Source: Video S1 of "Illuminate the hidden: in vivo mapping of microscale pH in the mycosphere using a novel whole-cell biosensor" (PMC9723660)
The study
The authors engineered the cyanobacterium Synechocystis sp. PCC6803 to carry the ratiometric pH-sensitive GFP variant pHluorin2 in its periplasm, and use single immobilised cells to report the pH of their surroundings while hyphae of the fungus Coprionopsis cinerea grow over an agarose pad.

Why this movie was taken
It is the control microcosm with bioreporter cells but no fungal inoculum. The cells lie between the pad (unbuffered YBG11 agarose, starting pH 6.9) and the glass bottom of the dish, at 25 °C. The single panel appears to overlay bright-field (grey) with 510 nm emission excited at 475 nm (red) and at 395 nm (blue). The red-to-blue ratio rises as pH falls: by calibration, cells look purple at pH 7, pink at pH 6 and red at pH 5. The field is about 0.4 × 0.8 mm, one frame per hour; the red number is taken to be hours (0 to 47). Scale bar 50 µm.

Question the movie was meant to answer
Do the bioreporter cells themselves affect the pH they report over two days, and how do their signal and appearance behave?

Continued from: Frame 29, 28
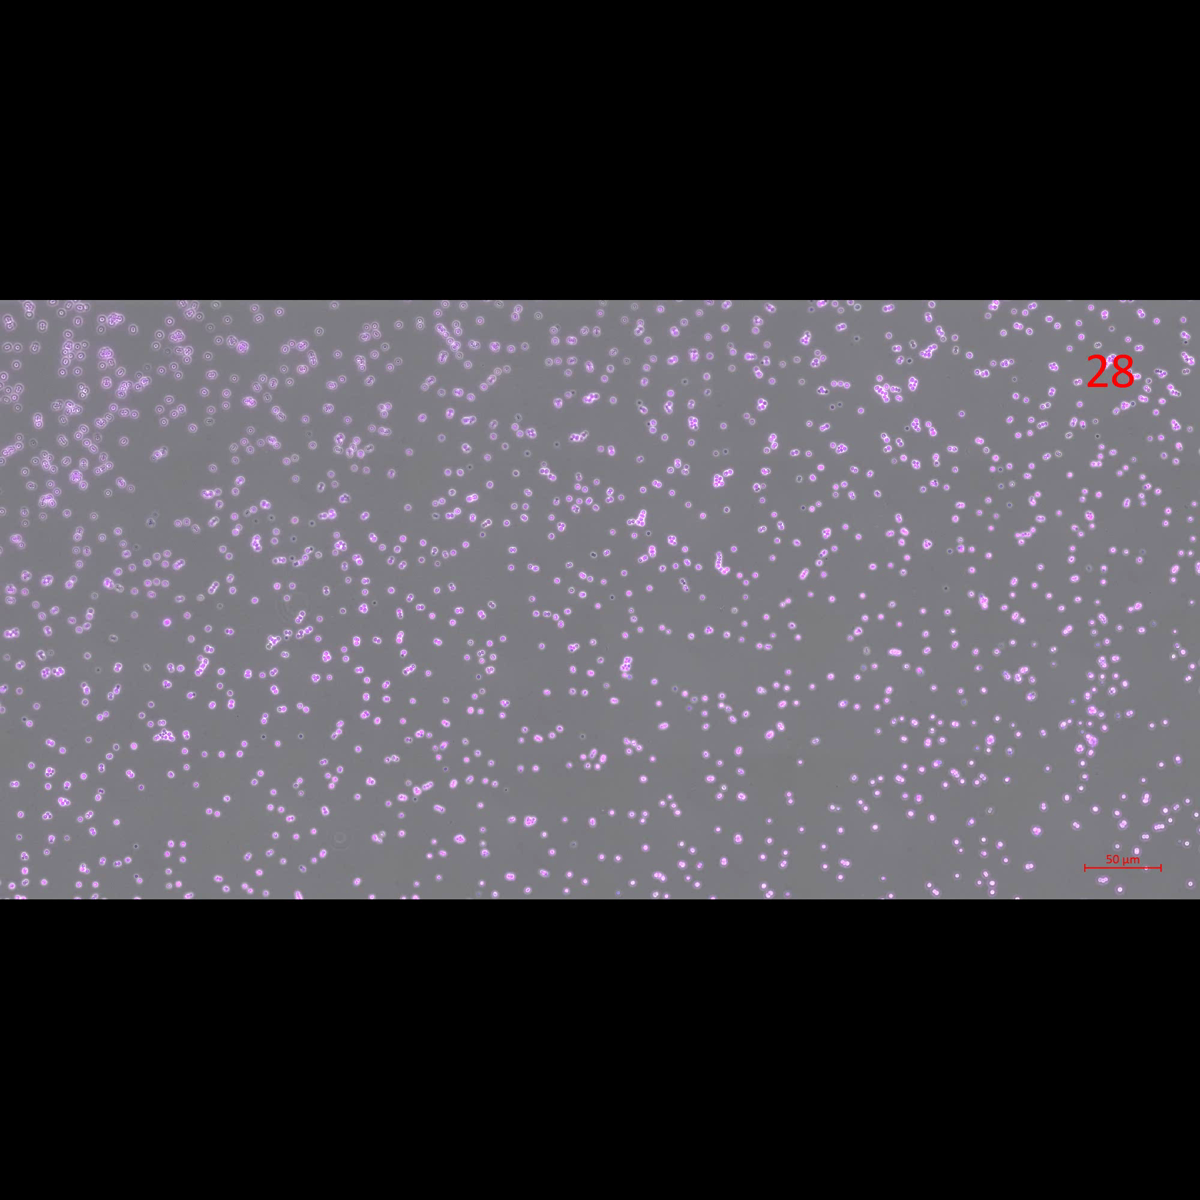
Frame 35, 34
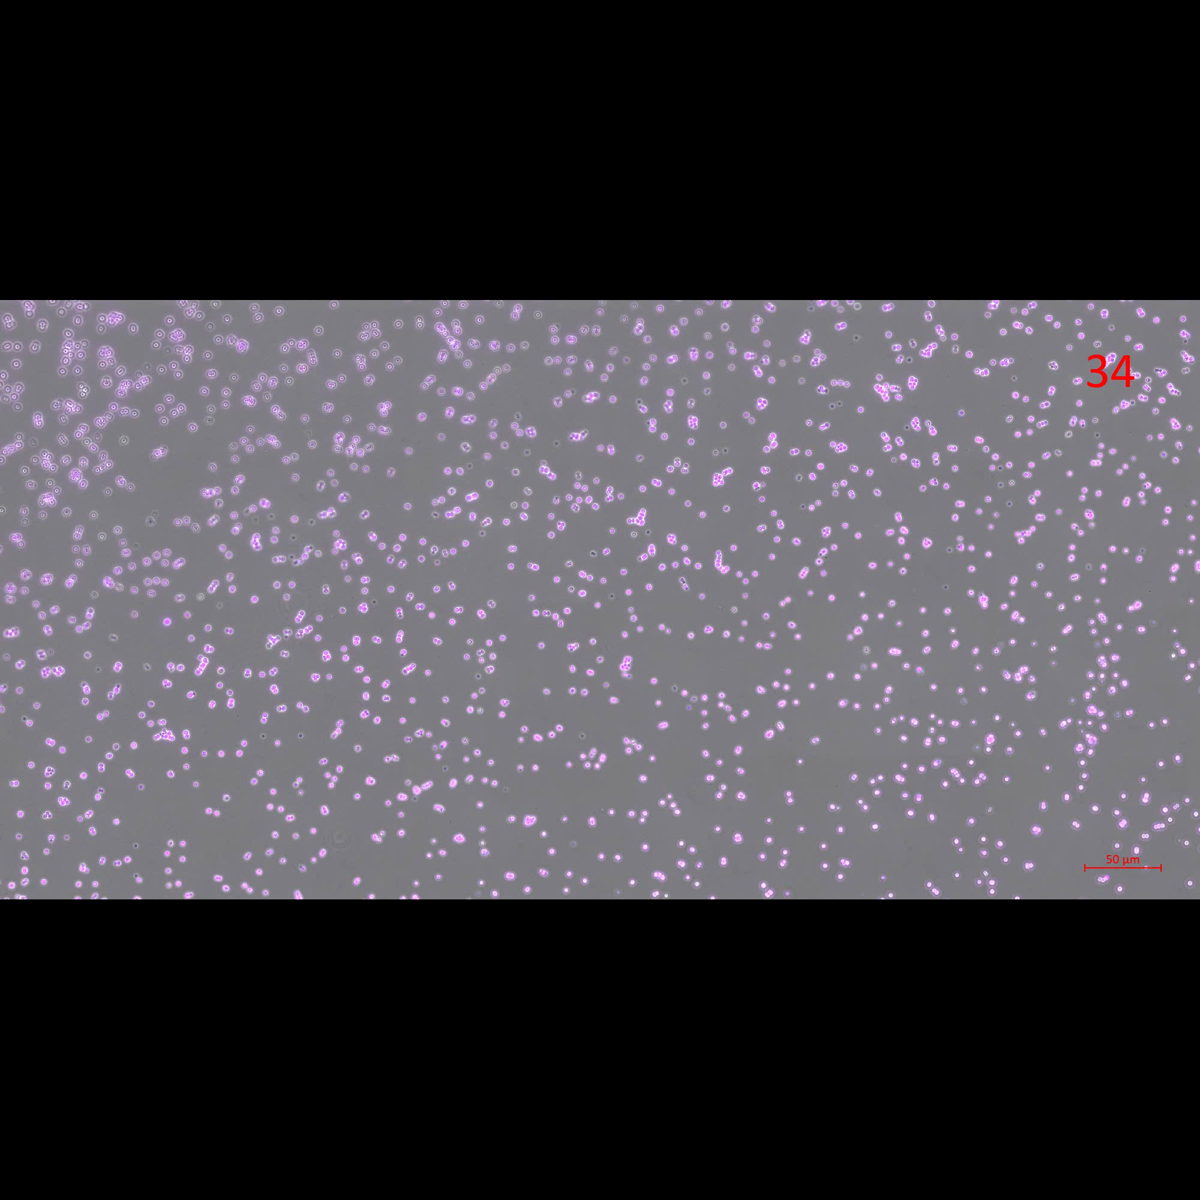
The bioreporters hold their pH reading from hours 28 to 34: the pHluorin2 ratio no longer rises and varies by only about 1%, between the pH 7 and pH 6 appearances. The published calibration for this reporter spans pH 4.4 to 7.4 (PMC9224906), so the flat signal is unlikely to be a sensor pinned at its limit. Nothing here challenges the cells with acid, however, so the movie cannot show that they would still respond after 34 hours.

The cells grow slowly without changing the reading. Pairs cover nearly a tenth more area than at hour 28 and some oval singles keep elongating, while the typical isolated cell still gains fluorescence. A few more cells lose most of their signal within an hour or two and keep only an outline, so death or leakage continues alongside growth, again without a pH trace in neighbours.

*Synechocystis* can crawl on moist surfaces using type IV pili, but these cells show no such movement, shifting typically less than half a micrometre relative to one another over the whole record so far. Either the pad pins them or this strain or condition does not support motility, so each acts as a fixed pH probe.

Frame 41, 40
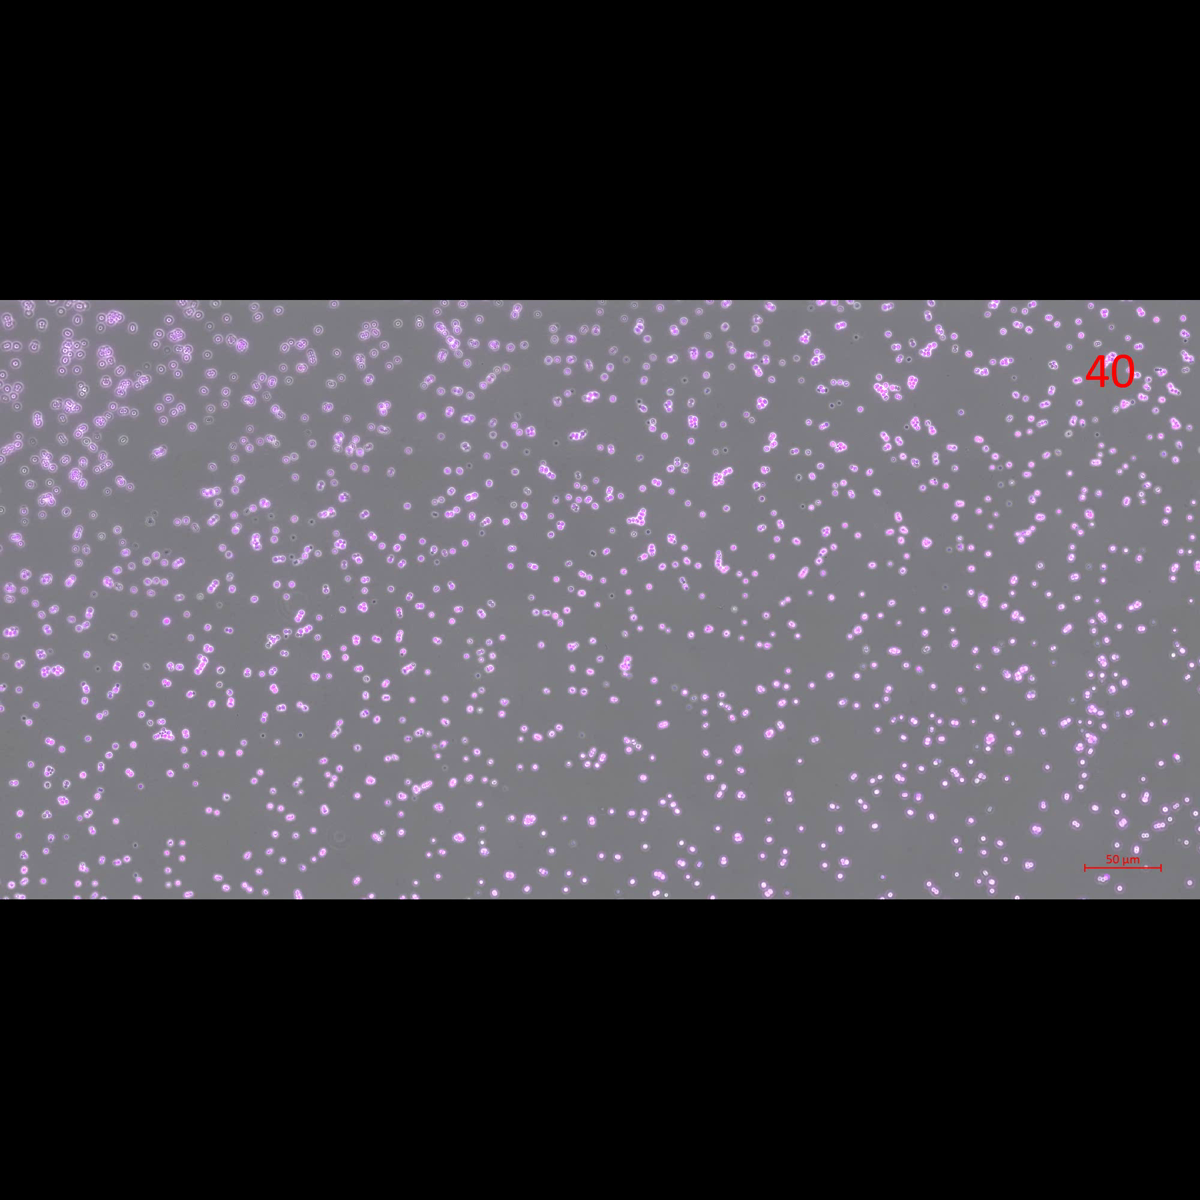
The bioreporters keep the same pH reading from hours 34 to 40: the pHluorin2 ratio changes by less than 1%, no more than it varies between hours.

This stability comes while cells are visibly growing. Some singles that were round at the start are now elongated and pinched into two lobes, and a single beside another cell has stretched into a pair-like body. *Synechocystis* divides gradually, by a constriction closing across an elongated cell (PMC2040150), and these look like that process at a slow pace. Net growth on nitrate and inorganic carbon should tend to alkalinise the medium, and growth on stored or supplied sugar to acidify it with CO2. Neither shows, so at this density and growth rate the exchange is either balanced or too small against the much larger pad. A dense or fast-growing population might behave differently.

The typical isolated cell is now about 1.5 times as fluorescent as early on, so synthesis outpaces bleaching and dilution. Losses continue cell by cell: about 10% of isolated cells are below half their early signal. Most cells still work as probes, but the array is slowly thinning.

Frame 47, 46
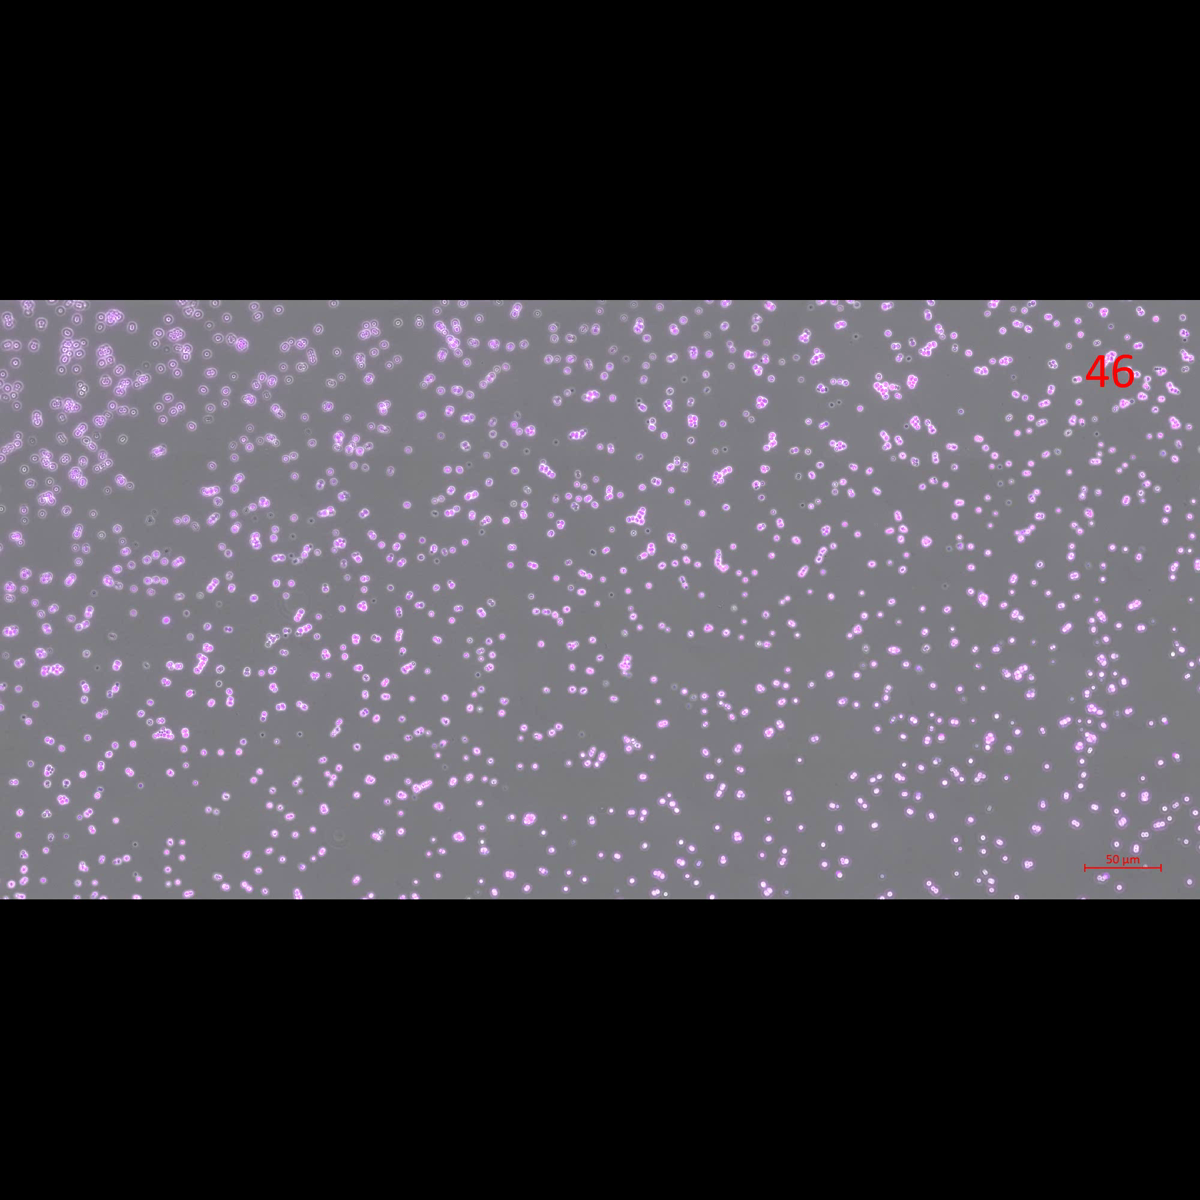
The bioreporters hold the same reading to the end of this interval, the pHluorin2 ratio moving by less than 1% between hours 40 and 46. Slow growth continues under that constant pH. Pairs again cover about a tenth more area, and a body that had been elongated beside its neighbour is now rounded into about four lobes, so at least one group has clearly gained cells. Individual cells also keep dropping out: a few more lose most of their fluorescence within an hour or two while their outline remains, and about 11% of isolated cells are now below half their early signal.

Over nearly two days, then, the population shows one field-wide drift towards acid that slows over about a day, then a plateau. The cells make no progressive or local pH change after that, though the cause of the drift remains unresolved. With fungus present, a ratio change can be blamed on hyphae only where it exceeds this drift, continues after it has levelled off, or differs between places. The control cannot show how the cells would behave if hyphae supplied nutrients or CO2, or whether these aged cells would still respond to acid.

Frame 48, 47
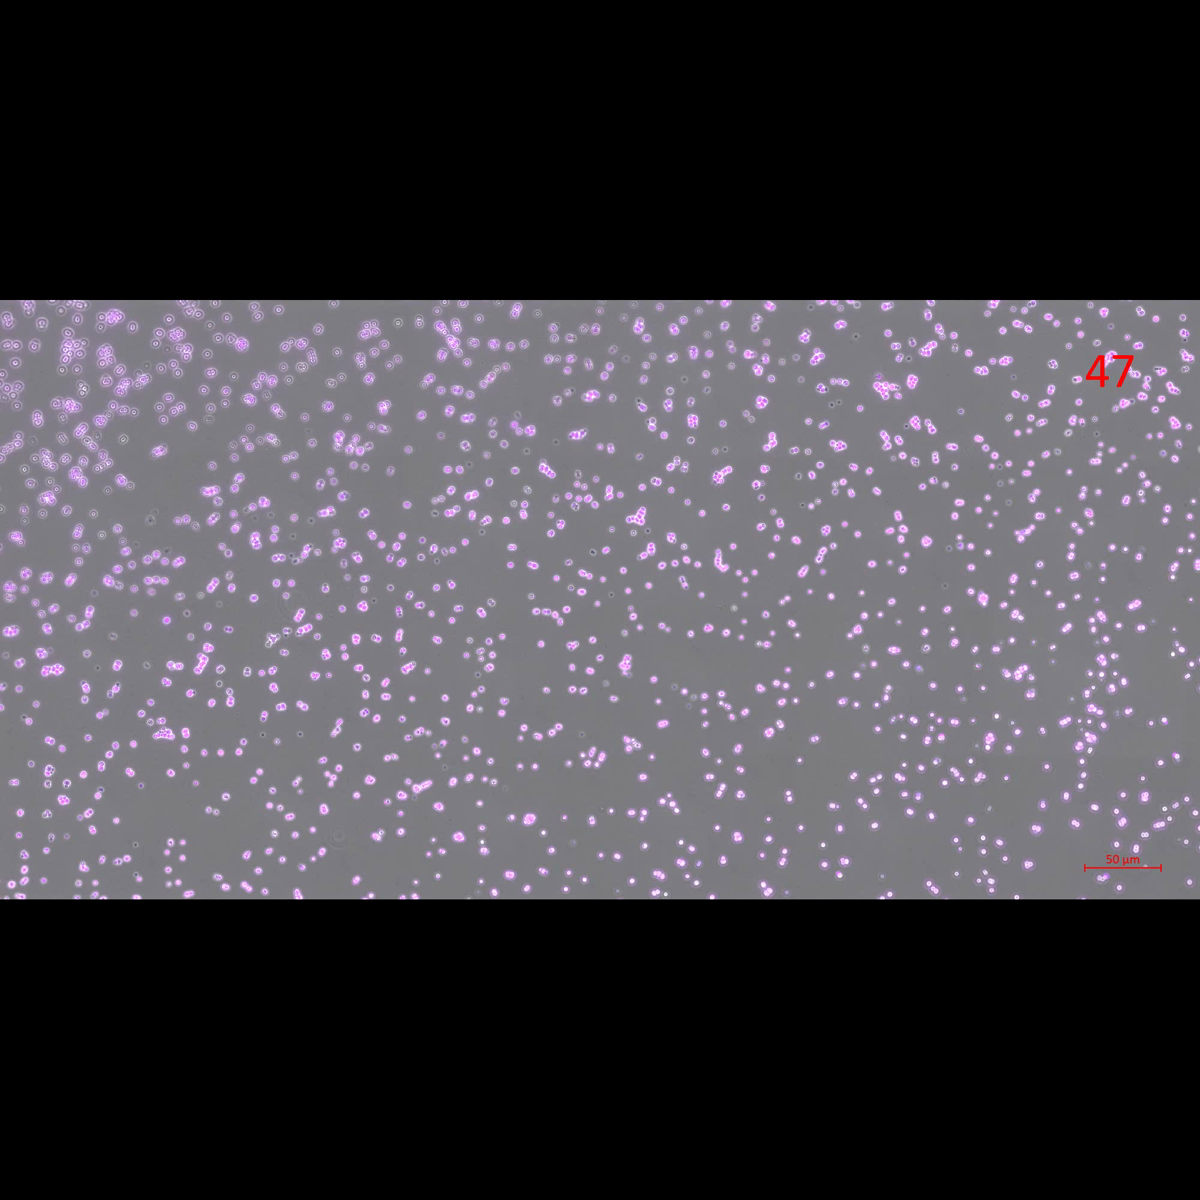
The bioreporters keep the same pH reading through this last hour, but several cells fail as probes.

One cell beside a large cluster, which had a sharp bright rim at hour 46, is now a ragged, diffuse body with no rim and a faint haze of signal around it. This looks like lysis: without an intact envelope and dense cytoplasm the cell no longer refracts light, while some reporter still clings to the debris. Its close neighbours stay sharp, so a shift of focus is unlikely, though no later frame can confirm it. At least three other isolated cells lose about half their signal in the same hour yet keep their outline. In those the periplasmic reporter probably leaked or was destroyed while the cell body stayed in place, which would fit a breached outer membrane better than bursting.

Cells around these losses keep their ratio, so a single death releases too little acid or base to register. Such losses cost the array a few probes without shifting their neighbours' readings, and the plateau of the control stands.

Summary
Each *Synechocystis* cell carries pHluorin2 in its periplasm, where pH should follow the surroundings because outer-membrane channels pass small ions. Acid shifts the reporter's excitation from 395 towards 475 nm, so every fixed cell acts as a pH probe.

At hour 0 most cells read near the pH 7 calibration appearance, matching the pad's starting pH of 6.9. The whole population then drifted towards acid: the displayed ratio rose about 30% by hour 4, nearly 50% by hour 10 and about two-thirds by hour 28, slowing with a time constant near eight hours. From about hour 28 to 47 it stayed flat to within 1–2%, between the pH 7 and pH 6 appearances. Clusters and isolated cells drifted alike.

The cells also changed. Most brightened, the typical isolated cell to about 1.5 times its early signal, and some grew slowly, with pairs enlarging and a few singles elongating or pinching into lobes. Roughly one isolated cell in ten lost more than half its signal, mostly after hour 16, and one appears to lyse at hour 47. Defocus increasingly broadened cells in one corner and shrank those in the opposite one.

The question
The movie answers partly. After about a day the bioreporters cause no visible progressive or local pH change, and neither slow growth nor individual cell death leaves a pH trace in neighbours. Before that, the reading is not stable: it drifts smoothly towards acid in the absence of any fungus. Applying the published line (PMC9224906) to the uncalibrated overlay would put the drift at very roughly half a pH unit.

The companion fungal movie (Video S2) shows how much this matters. Its ratio rises by the same factor as the control, about 1.6, until hour 16, when no hyphae are in view. It then climbs on to about 2.3 by hour 47, with hyphae entering at hour 24, whereas the control levels off. Only the later, extra part of that rise can be assigned to the fungus from these two movies.

The cause of the shared drift is unresolved: respired CO2, equilibration of pad and air, or a light effect on the reporter. No cell-free or fixed-reporter comparison is shown, and the control never tests whether old cells still respond to acid.

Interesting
First, the drift takes about a day, far longer than ions need to diffuse across the field. Slow CO2 exchange through pad and headspace, or the cells' own adjustment to the pad, could set that pace. I am sure of the drift but not of its cause. A buffered pad, a dye in a cell-free pad and reporter cells without repeated exposure would separate these.

Second, some cells lose reporter suddenly while their outline remains, and others fade together with their bright rim. I am fairly sure these are two kinds of loss, perhaps a breached outer membrane and gradual death. Chlorophyll autofluorescence, a membrane-integrity dye and regrowth would test this.

Third, many cells that read less acidic than their neighbours are on their way to losing fluorescence: as signal falls, their ratio falls too. I suspect that cell background at 395 nm takes over as reporter disappears. Reporter-free cells, and leaving out dim cells, would show how much of the cell-to-cell pH spread this explains.

